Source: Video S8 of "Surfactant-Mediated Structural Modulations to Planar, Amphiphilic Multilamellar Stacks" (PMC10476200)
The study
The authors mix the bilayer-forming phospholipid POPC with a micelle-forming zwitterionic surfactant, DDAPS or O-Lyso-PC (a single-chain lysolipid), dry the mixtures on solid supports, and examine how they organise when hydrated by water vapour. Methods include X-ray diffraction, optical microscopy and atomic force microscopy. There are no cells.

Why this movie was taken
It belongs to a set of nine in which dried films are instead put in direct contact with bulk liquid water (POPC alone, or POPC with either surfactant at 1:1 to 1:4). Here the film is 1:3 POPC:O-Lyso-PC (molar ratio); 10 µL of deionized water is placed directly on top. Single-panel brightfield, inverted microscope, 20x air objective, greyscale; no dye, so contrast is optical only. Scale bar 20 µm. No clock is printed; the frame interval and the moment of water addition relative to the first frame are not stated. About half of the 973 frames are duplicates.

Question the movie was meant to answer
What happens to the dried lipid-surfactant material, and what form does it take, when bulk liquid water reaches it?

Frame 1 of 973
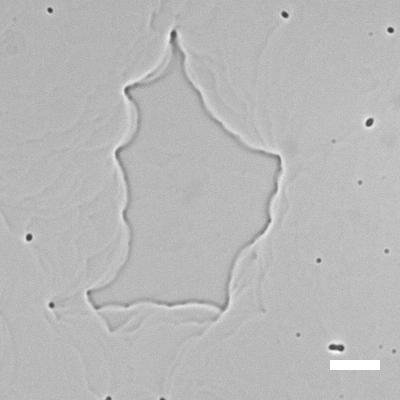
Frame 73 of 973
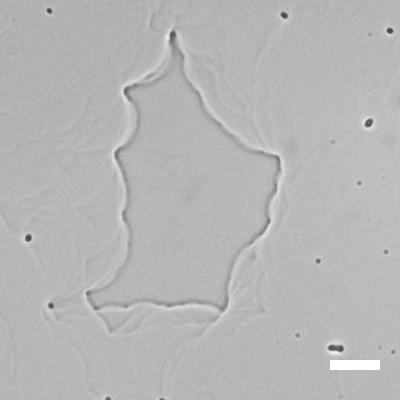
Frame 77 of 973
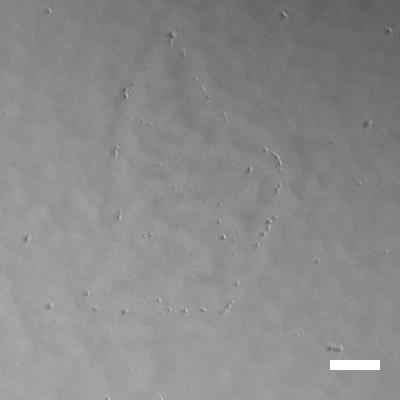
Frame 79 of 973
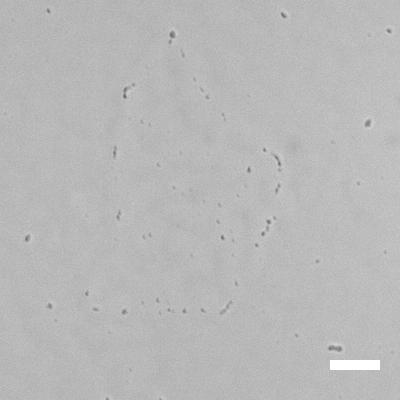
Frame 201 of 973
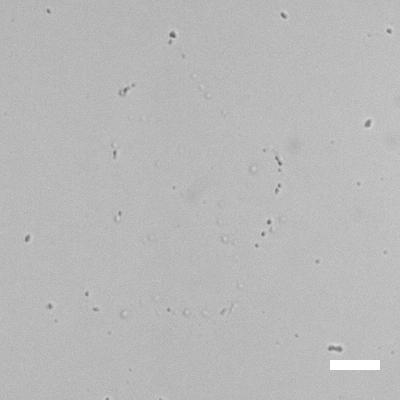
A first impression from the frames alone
The remnants that survive wetting sit mainly on the cusps of the old dry contour. Seen: comparing the contour in frames 1-73 with the remnants from frame 79, the top apex, the three left-hand cusps, the right corner and the dark nodes along the lower edge each carry a bead or short arc afterwards. The smooth bowed stretches between cusps on the left side leave almost nothing. A few extra beads lie between nodes on the lower edge and along the upper right side. Established: a liquid edge bows between points where it is pinned, and a uniform rim breaking up by capillarity would instead give roughly even spacing. Inference: thicker or compositionally different nodules (perhaps POPC-rich, perhaps foreign particles) may have pinned the film edge during drying and then resisted dispersal. The dry shape would then predict where lipid survives. The fixed cusps of the later moving edge could be the same kind of site.

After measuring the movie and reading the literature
Specks in a dried lipid film survive wetting
When water floods one dried lipid-lysolipid film, all 8-9 sharp corners of its old outline keep a speck, and those corners were already unusually dark before the water came, so the specks seem to mark dense spots of the dry film; whether those spots shaped the outline was not seen.

What cannot be settled comes first. The drying was not filmed and composition was not measured, so the proposal that nodules pinned the drying edge, and are POPC-rich, is untested.

What is seen: a dried 1:3 POPC:lysolipid film has one closed outline with sides bowed inward between sharp cusps. Flooding at frames 75-79 removes the outline and leaves specks along it. All 8 of 8, or 9 of 9, strict cusps keep residue within about 3 µm, against 43% when the specks are rotated round the outline (p = 0.007-0.0105). "Mainly on cusps" is too strong: 19 of 34 outline specks are elsewhere, and 15 lie inside. Cusps do hold 45-55% of the signal on 16-18% of the outline. Spacing is irregular, unlike simple rim break-up.

The dry film largely explains the bias. Cusps were already 1.8-3.0 times darker than the rest of the outline; a uniform bent line would give 1.0-1.6. With curvature held fixed, dry darkness predicts residue (partial rho 0.48, p = 0.002); with darkness held fixed, curvature does not (0.13, p = 0.19). The two are closely linked (rho 0.80), and the raw difference between them is not significant.

In the 1:4 lysolipid movie, 21 of 21 dark bodies leave residue, against 23% of line pixels elsewhere and 4% of other area. Yet 26-46% of remnants there have no dry body nearby, so the rule is not complete. Cusp geometry was not measured in that movie, and four other opened movies cannot test the point.

Evidence for pinning is weak. The 1:4 bodies lie on drying lines, but no more at line meetings than other points on lines; in 1:3, 4 of 6 off-outline particles touch two or more lines against 42% of random points. Nodules may have pinned the edge, or corners may have collected the last drying material.

Cusp specks stay dark for over 100 frames; interior specks, absent from the dry film, mostly fade. The interior ones may form on wetting or drift out of focus.

The paper reports dissolution and amorphous lipidic particles, not their positions. Pinning of retreating edges by obstacles is known, for instance in polymer films (PMC8222397). What is left as new is modest: in two lysolipid films, much of what remains after flooding marks dense spots of the dry film, so residue should be compared with the dry frame before it is read as newly formed.

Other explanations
1. Corners collect material rather than causing the pinning: the last liquid dries thicker at an existing corner. About 35%; compatible with the residue result, and not separable here from pinning. For: arc-shaped residue at (126,90) and (278,160) copies the edge, and darkness tracks curvature (rho 0.80). Against: isolated round bodies away from the outline also survive.
2. Capillary break-up of a rim: about 5% for cusp beads, more plausible for the lower-edge row, where beads lie between cusps. Against: CV 0.68 and cusp bias.
3. Bodies newly formed on wetting: unlikely at cusps, likely for interior beads, which have no dry counterpart (median dry signal 2 vs 49 at cusps). Pale rings could also be defocus.
4. Imaging artefact: about 3%. Positions hold within about 1-2 px and cusp beads persist over 100 frames. Frame 75 has a focus change and a bubble-like body at the apex, so averages before and after were used. Residual optical darkening of a bent line beyond the synthetic control cannot be wholly excluded.

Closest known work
Nearest opened: PMC8222397 (passages read), contact lines of dewetting polymer films pinned at and distorted by pillars. Same: localised pins can shape a retreating edge. Differs: engineered pillars, polystyrene, no lipid, no rewetting. PMC10476200 (source, passages read): same movies, particulate residue reported without positions. PMC10269432 and PMC4667246 (not opened): stick-slip evaporation on pillars. PMC5316993 and PMC9163176 (not opened): particle deposits at drying edges. Left as new: only the positional link between dry dark spots and residue in S8 and S9. Seven searches found no paper mapping this, within openly available titles and abstracts.

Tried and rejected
My first draft said S9 bodies sit where drying lines meet. The on-line control (91% of random line points also have two or more arms) withdraws that; only "on lines" stands. The uncorrected off-cusp correlation of 0.60 (sampled points) is replaced by 0.49 with a rotation test. The loose 21-cusp list is not relied on. A bent-line blur was tested with a synthetic line and does not account for the cusp darkness. Stage shift was excluded. Cusps of the later moving edge (frames 351-973) were viewed, not measured. S7 growth of round bodies beside particles was not pursued.

